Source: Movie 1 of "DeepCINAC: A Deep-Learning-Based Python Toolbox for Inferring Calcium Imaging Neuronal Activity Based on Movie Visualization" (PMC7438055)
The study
The authors build software, with a viewer for manual labelling and a neural network, that decides from the raw calcium imaging movie when each neuron is active. They develop it on recordings from the hippocampus of living mouse pups.

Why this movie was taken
It is shown in the introduction as an example of the raw recordings to be analysed. It is an in vivo two-photon recording from the CA1 region of a 12-day-old pup. The pups in this dataset received a virus at birth that makes neurons express the calcium sensor GCaMP6s (brighter when calcium rises, used as a sign of activity); they were imaged head-fixed through a cranial window. Single greyscale panel, field of view 80 × 80 µm. The caption gives 8 Hz, played 10 times faster than real time (the methods give 10.6 Hz for the general recordings). No clock or scale bar is visible in the frames supplied, and many frames in the file are repeats.

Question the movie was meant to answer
In this field, which cells change in brightness, when, and how are these changes arranged in space and time?

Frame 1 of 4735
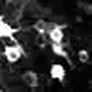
This is a small patch of CA1 in a living 12-day-old mouse, where hippocampal neurons are still wiring up. In other pups of this age activity is becoming more continuous, and only about a third of transients still fall inside synchronous events, against more than half at day 5 (PMC9363116). Network bursts are not gone, however: another CA1 study finds burstiness peaking around day 11, after inhibition has become effective (PMC9762703). When a neuron fires, voltage-gated channels admit calcium, which binds GCaMP6s and brightens it. In cortical neurons the sensor peaks about 0.18 s after a single spike and decays over about 0.55 s (PMC6664352), so closely spaced spikes merge into one longer transient. The recording will test which neurons produce such transients, and whether neighbours do so together.

At this moment the neurons differ greatly in GCaMP6s signal. Several have a bright cytoplasmic ring around a darker nucleus, the usual pattern when the sensor is kept out of the nucleus. The compact lower soma and the large cell cut by the field's edge are saturated throughout; they may be firing, or carry much sensor, perhaps even in the nucleus. That large cell extends thick processes, probably dendrites, and could be an interneuron, though shape alone cannot settle it. Faint rings in the central cluster are probably quiet or weakly expressing neurons, beside a small bright spot that may be a process in cross-section. One frame cannot separate resting expression from activity; only changes over time can.

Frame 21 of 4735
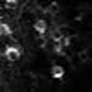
Several neurons are probably coming down together from a shared bout of activity that began before the movie. The large edge cell, the two stacked central somata, the small ring-shaped neuron to their right, the lower soma and the left-hand ring neuron all lose GCaMP6s signal, with the steepest drop first. Their processes dim with them, as expected if pumps and exchangers clear calcium throughout each cell and the sensor then releases it. The rise was not captured, so the firing order and any common trigger remain unknown.

The ring-shaped neuron in the central cluster ends about as bright as it began, so the fall is neither a display change nor common to all cells; it was probably quiet throughout. A small body beside the stacked pair and a faint ring near the top emerge as brighter cells fade. The field stays in register, so these are more likely dim structures no longer hidden by the glare than cells brought into focus.

The lower soma now shows a dark nucleus, so the earlier suggestion of nuclear sensor looks unlikely; saturation had hidden the gap. Its persistent cytoplasmic crescent may reflect resting sensor or residual calcium.

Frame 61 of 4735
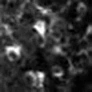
Activity passes from scattered local transients to a brief, broader event involving only some of the neurons. A small ring-shaped neuron at the right of the central cluster flares and fades with only a slight neuropil rise, then a previously dark soma below the left-hand ring neuron does the same. Next the neuropil brightens widely, and the upper central soma saturates a step later along with a process above it. That points to many fine axons and dendrites carrying calcium together, probably from shared synaptic input that then drives this cell past threshold. The neuropil then fades, but the upper soma stays bright and fills a tapering process, probably a dendrite. Two adjacent somata near the bottom light up only now, so recruitment is staggered.

The left-hand ring neuron brightens mainly on one side, perhaps in a dendrite base or an overlapping cell. The lower soma does not join and stays in place, arguing against gross movement or a global gain change. Its persistent crescent now looks more like resting sensor than residual calcium.

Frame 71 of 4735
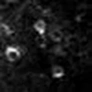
The shared event is ending, and the neurons recover to different extents. The two adjacent somata near the bottom, among the last to light up, are already almost dark. Their flare was therefore probably a short calcium transient over very low resting fluorescence, perhaps from only a few spikes. The surrounding neuropil, the edge cell and the upper-right ring neuron dim too, as expected if shared input has stopped and calcium is being cleared.

The upper central soma falls from saturation to a ring around a dark nucleus, and its tapering process fades. A bright spot remains at its lower pole, perhaps slower clearance at the dendrite base or an overlapping process. The left-hand ring neuron keeps a bright cap but loses the lobe beside it, where a faint ring remains, favouring an overlapping cell. Its cap could be lingering calcium or resting sensor.

The lower soma's crescent hardly changes, supporting resting sensor and arguing against a large focal shift as the main cause.

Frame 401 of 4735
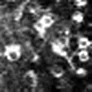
The network goes from firing in ones, twos and small groups to a much larger shared event. For most of the interval the neuropil stays dim. The small ring-shaped neuron beside the upper central soma, not the one that flared earlier, saturates first, and the upper central soma saturates with it before both recover. Later the edge cell and the lower soma flare together, and the left-hand neuron, the upper soma and a neuron right of centre saturate as another group. The lower central soma brightens and fades several times, mostly without them. Local connections or selective input could link such groups. Then many neurons, several of them previously inconspicuous, light up together with the neuropil, probably because a common synaptic volley drives them. A forked process extending from the newly active group right of centre also fills, probably a dendrite carrying calcium from synaptic input or back-propagating spikes.

The small ring neuron and the lower central soma do not visibly join this event, perhaps through inhibition or lack of input. The lower soma, which had saturated more than once, is back to its crescent, supporting resting sensor there and arguing against a global gain change.

The upper soma's bright pole persisted through the quiet stretches, so slow calcium clearance now looks unlikely; resting sensor or an overlapping process fits better.

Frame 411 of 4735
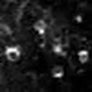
The large shared event collapses, and the field returns to sparse resting signal. The neuropil darkens together with the recruited somata, and the forked process vanishes, as expected if the common synaptic drive ends and calcium is pumped out. The neuropil reaches baseline between one view and the next, eight file frames apart, or about a second if each file frame is one acquisition at the captioned 8 Hz. Single-cell transients also keep only about 15 to 30% of their rise after such a step, close to the 0.55 s decay reported for GCaMP6s after one spike (PMC6664352). The collapse is therefore fast but within reach of ordinary clearance, especially in thin neuropil processes. The remaining rings stay in register, and the faint arc at the left edge and the spot below the upper central soma are probably unmasked as the neuropil fades.

Recovery is uneven: of the two stacked neurons at the right, the upper one almost disappears while the lower keeps a bright cap. The left-hand ring neuron again loses its adjoining lobe but keeps its cap, and the upper soma's pole and lower soma's crescent persist, strengthening the case for resting sensor there.

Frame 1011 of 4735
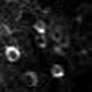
The network alternates between sparse activity and about eleven broad events, and successive events recruit different groups of neurons. The edge cell flares early with few partners, then the lower central soma, then the upper central soma as the neuropil rises. Later events pair the small ring neuron with a right-edge ring, the two central somata with that same ring, or the lower-left neuron with the small ring neuron's right-hand neighbour. The upper central soma saturates with its tapering process in three more, then returns to its ring and bright pole. In a late, stronger event it stays near rest while the lower central soma, the lower-left neuron, a ring further to the right, the right-of-centre soma and the edge cell are active.

The small ring neuron and the lower central soma, which missed the earlier large event, now join some events, so their absence was not fixed exclusion; synaptic drive or inhibition probably varies between events. The lower soma also shows that it can fire hard: it saturates and fills a process at its base just after one broad event, while the neuropil is dark, and again within the last one. It returns to the same crescent each time, favouring resting sensor. The right-edge ring's cap is gone and the cell flares again later, so the cap was more likely lingering calcium.

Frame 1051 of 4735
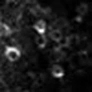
The network again moves from neurons firing in turn to one broad shared event, then back to rest. First the ring-shaped neuron at the right flares almost alone, and as it dims, the neuron stacked above it brightens. The neuropil and many somata then light up together, probably under common synaptic drive: the upper central soma saturates, as does a soma right of centre with a long process, probably a dendrite. The right-hand pair that had just fired now sits dark against the bright neuropil, perhaps held back by inhibition or simply receiving little input.

The lower soma joins too, brightening around its whole rim but less than in its own saturated flares, and returns to its crescent; surrounding neuropil may add some of that signal.

The neuropil fades first. The upper central soma and the right-of-centre soma with its process dim more gradually, consistent with larger calcium loads there. The lower-left neuron, fading at the start, reactivates briefly with the event.

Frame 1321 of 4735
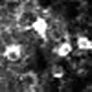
The network now goes through six broad events that differ in how strongly they drive cell bodies. In three of them the neuropil brightens widely along with the process above the left-hand ring neuron, yet few somata flare. This may be input too weak to make most local cells fire, or activity in axons whose somata lie elsewhere.

Between them, neurons fire in small groups. The upper central soma saturates with the right-of-centre soma, and later with the lower central soma. The left-hand ring neuron then saturates for several successive views, the longest single-cell response so far, and fills two processes, probably its dendrites carrying calcium from a sustained burst; the lower-left neuron brightens with it, and the left-edge cell flares before and after. As a weak neuropil event fades, the small ring neuron and the lower soma saturate together, the lower soma filling processes at its base. The lower soma then returns to its crescent, again fitting resting sensor.

The final event brings intense somatic responses: the upper central soma fills processes on two sides, and a ring neuron beside the right-of-centre soma and a right-edge neuron saturate. The left-hand neuron's nucleus stays dark while its upper side and adjoining lobe brighten, again allowing for an overlapping cell.

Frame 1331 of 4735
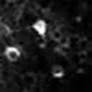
The broad event is over and the field is back near rest, but the upper central soma stays strongly bright while its neighbours do not. The ring neuron beside the right-of-centre soma and the right-edge neuron go from saturation to faint patches in one step, along with most of the neuropil. The upper soma's processes dim more than its body, as expected because thin processes have more membrane per volume and clear calcium faster. Its body may hold a larger calcium load or still be firing, since the cells around it recover in the time it barely dims.

That step is about a second if each file frame is one acquisition at 8 Hz, so the fall is at the fast end of GCaMP6s decay but does not need another cause. The arc at the left edge and the spot below the upper soma return, as they did after the earlier collapse, while the remaining rings stay in register; fading neuropil probably unmasks both.

The left-hand neuron returns to a ring with a bright cap, and the lower soma's crescent persists, again fitting resting sensor.

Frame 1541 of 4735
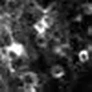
Broad events now follow one another closely, six in this interval, and the active group keeps changing. In the first, the upper central and lower-left neurons saturate while the lower soma is still rising. As the neuropil darkens, the lower soma goes on to saturate, fills thin processes at its base and stays bright while nearly everything else is quiet. Its burst therefore began with the field-wide event and outlasted it, which does not require separate local input. A right-hand ring and a small upper-right body are bright with it. It then returns to the same crescent, supporting resting sensor there.

Later events bring in the upper central soma, then the lower central soma with the right-hand ring and the right-of-centre soma. The small ring neuron saturates a step later, almost alone, followed by an event centred on the cells just above it and by a second flare of the lower central soma. The upper central soma and lower soma then fire together, and in the last event they give way to a right-edge ring, the lower-left neuron and a cell at the bottom edge.

Beside the left-hand neuron's still-dark nucleus, the adjoining lobe becomes a large saturated body, apparently with its own tapering processes. This strengthens the case for a second, overlapping neuron.

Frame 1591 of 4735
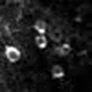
Two cells overlapping at the left show partly separate activity, which strengthens the earlier two-neuron reading. In most of the broad activity the lobe over the left-hand neuron's upper side stays bright while that neuron's nucleus remains dark. The lobe then fades to leave the resting ring. Next the left-hand neuron itself saturates around its whole rim and fills a process at its upper pole, probably after its own burst of spikes. It returns to a bright ring, with calcium probably still being cleared.

The shared activity comes in stages. As the right-edge ring neuron dims, the lower soma saturates with the lower central and lower-left neurons, a right-hand ring and a small upper-right body, while neuropil is falling. Neuropil then brightens again as the lower central and lower-left neurons flare a second time and the right-edge neuron reactivates. Such staggering suggests successive waves of input, or different thresholds and inhibition, rather than a single synchronous volley.

The neuropil falls first, while the lower central soma recovers more slowly. That soma later brightens modestly again together with part of a ring beside the right-of-centre soma, with the neuropil quiet, consistent with a return to sparse firing.

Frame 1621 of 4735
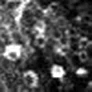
The network runs through two broad waves of activity that recruit different neurons. In the first, the neuropil brightens with the lower-left neuron, a soma in the upper-right corner and patches beside the upper central soma's pole, while the lower soma keeps only its crescent. The neuropil then fades but the corner soma stays bright, so its signal is not just surrounding neuropil. The lower central soma, active just before, has already dimmed to a spot at its lower pole.

The second wave is stronger: the lower soma saturates, as do a compact body to its right and the process above the left-hand neuron, probably a dendrite. The left-hand overlapping lobe brightens again above a nucleus that stays dark. Common synaptic input probably drives each wave, with excitability and inhibition deciding which cells respond. The corner soma is now gone and two small rings emerge at the right. The established rings keep their positions and outlines through both waves, so most of the changed membership probably reflects different neurons firing rather than a shift of the imaging plane. The two waves are two steps apart, about two seconds at the captioned rate, so the circuit can switch active groups quickly.

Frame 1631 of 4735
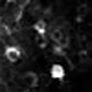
The broad wave collapses while two neurons carry on or intensify their activity, so the cells do not all stop with the shared input. As the neuropil darkens, the lower soma brightens further and fills processes at its base, and the right-of-centre soma saturates with its long process. Both have probably fired a late burst, with spikes or synaptic input raising calcium in their dendrites. The right-of-centre soma then fades to a dim patch. The lower soma loses its thin processes but stays bright in the body, as expected if thin processes clear calcium faster.

The lower-left neuron outlasts much of the neuropil before fading, and the left-hand neuron's overlapping lobe recedes to leave its ring and bright cap. The upper central soma's pole persists again, fitting resting sensor or an overlapping process.

The compact body to the right loses most of its signal in one step, and the two small rings sink back with the neuropil. A step is about a second at the captioned rate, and the field stays in register, so rapid clearance after a brief discharge can explain this without a focal shift.

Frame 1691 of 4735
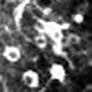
The network passes from neurons firing in small groups to its broadest shared event so far. The two stacked central somata brighten together while the lower soma recovers to its crescent. Next the small ring neuron saturates and the lower-left neuron brightens, with only modest neuropil. After a lull, the upper central and left-hand neurons brighten moderately, and the process above the latter and some neuropil follow, perhaps as input builds.

The neuropil then rises strongly. The lower soma saturates with processes at its base, and the left-hand neuron, lower-left neuron and right-of-centre soma light up too, probably through strong common drive with recurrent excitation.

A large branched body fills around the small ring neuron, whose nucleus remains just visible. A faint shape with a similar rightward arm flanked that neuron during its earlier flare, so this may be an overlapping multipolar cell, possibly an interneuron, though saturated neighbouring somata and dendrites could merge into the same outline. The right-hand ring responds only weakly, so recruitment is still selective.

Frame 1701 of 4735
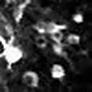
The broad event collapses, but the left-hand neuron does the opposite and saturates, probably because it fires a strong burst as the others stop. Its dark nucleus disappears, through saturation, calcium-bound sensor above and below it, or the overlapping cell. Processes at both poles fill, probably dendrites. Two bright arms toward the field's edge enclose a dark oval. They light up with this neuron while the edge cell beside them is dimming, so they are more likely its own dendrites than the rim of another active cell.

Elsewhere the neuropil and lower-left and lower central neurons dim, while the lower soma loses its processes but stays bright, especially at its crescent. The right-hand ring neuron brightens, so the late activity is selective. The established rings stay in place through the change, so it reads as a real shift in which cells are active, within about a second at the captioned rate.

The large branched body now separates into the small ring neuron, an upper arm and the right-of-centre soma with its long process, so merged neighbours look likelier than the single multipolar cell I suggested.

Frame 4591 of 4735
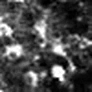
The network keeps up its alternation throughout this long interval, with about 55 broad neuropil events in changing company, and ends in another. The lower-left, upper central and right-of-centre neurons are bright in roughly 65 to 80% of those events, while the small ring neuron and the right-hand ring join only about one in ten. Surrounding neuropil inflates the first figures, but such uneven participation suggests that some cells receive the common drive more readily. In a few isolated views the whole pattern is replaced by unfamiliar shapes and then returns, probably when the pup moves the tissue out of the imaging plane. More slowly, the lower soma's crescent dims and becomes a patch with a tail, fitting gradual axial drift.

Now the upper central soma fills its tapering process while its nucleus stays dark. The right-of-centre soma lights a long dendrite-like process, and the lower soma saturates with a process at its base. The left-edge cell and the right-edge neuron show bright rims, while the small ring neuron is dim, so recruitment remains selective.

The left-hand neuron's nucleus is dark again below the bright overlapping lobe. Its earlier disappearance was therefore temporary, arguing against lasting nuclear sensor. Its processes near the edge have faded although the edge cell is bright, again pointing to the left-hand neuron's own dendrites.

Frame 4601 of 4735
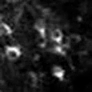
The shared event collapses, but the small ring neuron brightens modestly against the trend, probably firing a little as common drive ends. It goes from a dark nucleus with almost no rim to a complete ring with a strong lower pole, though far below its saturated flares. Its nucleus was already visible, so a calcium rise is likelier than the cell simply moving into focus. It may have been inhibited during the event and then released, or received a later input.

The neuropil darkens, and the right-of-centre soma shrinks to a bright core as its long process fades, as expected if thin processes clear calcium faster. The left-hand neuron returns to a ring with a bright cap, fitting resting sensor. The lower soma loses its saturation but keeps a bright lower patch and tail, where resting sensor and calcium still being cleared may add together.

The right-edge neuron and the body at the top edge almost vanish, while the left-edge cell keeps only one side of its rim. These losses take one step, about a second at the captioned rate, and the field stays in register, so they fit cells that stopped firing rather than a focal shift.

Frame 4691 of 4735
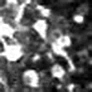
The network goes from small-group firing to another very broad event, which builds in stages. The left-hand neuron saturates early, with its two edgeward arms, while the small ring neuron is still bright. After that ring fades, its right-hand neighbour flares and the lower-left neuron brightens briefly. The left-hand neuron then brightens strongly again as a right-edge ring lights up, and the field falls quiet.

The large edge cell next saturates and fills branching dendrite-like processes as the neuropil rises, while the upper central soma is still dim. It could be driving the others or simply receiving the shared input first. The left-hand neuron, the lower soma and a body at the top edge follow, and the upper central soma saturates last, with the right-of-centre and lower-left neurons. The edge cell's thin branches have by then faded, as expected from faster clearance. The small ring neuron stays dim, perhaps inhibited.

The left-hand neuron's arms are absent when the edge cell first saturates and return when the left-hand neuron does, supporting their being its own dendrites. The right-hand neighbour, having flared separately, now merges with the right-of-centre soma's outline, again favouring adjacent neurons over one multipolar cell.

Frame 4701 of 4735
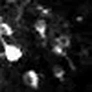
The broad event ends and the neurons recover at their own rates, with a graded fade that fits calcium clearance and GCaMP6s unbinding. The neuropil and small bright spots lose most of their signal first, then the somata keep dimming more slowly in fixed positions, so no focal shift is needed here.

The left-hand neuron stays saturated while its two arms narrow and dim, probably because its body holds a large calcium load or is still firing; saturation would hide any decline. The left-edge cell clears to a bright arc around a dark nucleus, and the lower-left neuron stays bright along one side.

The right-of-centre soma shrinks to a bright core as its long process fades, and the right-hand neighbour separates as its own ring, confirming two adjacent neurons. The upper soma's pole and the lower soma's bright patch remain. The small ring neuron's faint rim vanishes with the neuropil, so it may have been surrounding signal rather than its own activity.

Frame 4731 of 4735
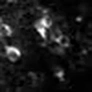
The shared activity had not finished: a second wave follows the lull, then the network returns to selective activity. The neuropil brightens again as dendrite-like processes light up near the upper central soma, right-of-centre soma and right-hand edge, probably under renewed synaptic drive. The left-hand neuron is meanwhile already coming down, so its late burst probably ended before this wave.

The neuropil then darkens and the lower-left neuron fades almost completely, so most of its brightness was a transient. The left-hand neuron's lower side clears first, exposing its dark nucleus beneath a bright upper lobe. Its saturated body therefore probably included the overlapping cell.

With the neuropil quiet, the upper central soma brightens beside a small ring-shaped cell that had been bright there only in a few earlier events, perhaps through local input to the pair. The right-of-centre core meanwhile fades, leaving the right-hand ring to stand out beside it; the field stays in register, so this needs no focal shift. The movie stops with this pair active, before their recovery is seen. The lower soma's bright patch persists throughout, again fitting resting sensor.

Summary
Developing CA1 neurons admit calcium when they fire, and GCaMP6s reports this as a rapid rise followed by slower decay. In this patch, neurons alternate throughout the movie between firing singly or in small groups and broad events in which neuropil and several somata brighten together, probably through common synaptic drive. By one neuropil threshold there are 87 broad events, a median of 40 file frames apart; the count ranges from 60 to 121 as the threshold changes. If each file frame is one acquisition at the captioned 8 Hz, which cannot be confirmed here, that is about one every 5 s, inside the 0.1–0.5 Hz rhythm reported for CA1 at this age (PMC9762703). About two thirds occupy a single view, eight file frames or about a second. Isolated somatic transients keep only about 15 to 30% of their rise one view later, as GCaMP6s kinetics predict (PMC6664352), so the abrupt collapses need no focal shift. Thin processes, probably dendrites, fill with strong somatic signals and usually fade first, consistent with faster clearance. The field stays in register except for a few brief excursions, such as at 2169 and 4521, and slow axial drift.

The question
The movie answers this largely. The changing cells include the large edge cell, left-hand neuron and its overlapping lobe, upper and lower central somata, small ring neuron and its right-hand neighbour, right-of-centre soma, lower-left neuron, lower soma and right-hand rings. On average about a quarter of 15 tracked cells are active in a broad event, against 3% when the neuropil is quiet. The lower-left, right-of-centre and upper central neurons join 60 to 70% of events (about 22 to 25% expected by chance), while the left-hand neuron (14% against 12%) and the small ring neuron (9% against 5%) are not clearly tied to them. Successive events share hardly more members than events paired at random. Once the common neuropil signal is removed, pairwise correlations are weak (median 0.04) and decline only slightly with distance; the strongest pair, right-of-centre and lower-left, reaches 0.58. This resembles the nearly random burst recruitment described in CA1 at this age (PMC9762703), with a few reliable joiners. Neuropil overlapping the somata inflates some figures. Onset order within an event and spike numbers remain unresolved, because of saturation, overlap and sampling only every eighth file frame.

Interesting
1. Some neurons brighten as the neuropil falls: the lower soma by 817, 1401 and 1631, the left-hand neuron by 1701 and the small ring neuron by 4601. Across all events, onsets one view after the peak are close to chance (lower soma 8 against 6.6 expected, left-hand neuron 10 against 6.2, small ring neuron 3 against 3.3), so release from inhibition is not supported as a rule. Confidence is high for the individual cases, low for any cause. Record faster, image labelled interneurons, then silence them.

2. Between 1051 and 1321, neuropil brightened widely at least three times with almost no somatic response, whereas the event at 1321 recruited somata strongly. Incoming axons may be active without driving local spikes, or inhibition may limit output. Confidence is moderate for the contrast, low for the cause. Express different sensors in afferent axons and CA1 neurons, with simultaneous electrical recording.

3. The lower soma's crescent, the upper soma's pole and the left-hand cap return after many transients, although the crescent dims and changes shape late on. They may reflect uneven sensor or organelle distribution, or overlapping cells. At the left, the lobe follows the neuropil closely (correlation 0.81) and the neuron below only weakly (0.30), so part of it may be neuropil, but the separate body at 1541 favours a second cell. Confidence is high for persistence, moderate for that overlap. Acquire z-stacks with sparse structural labelling and a calcium-insensitive reference fluorophore.

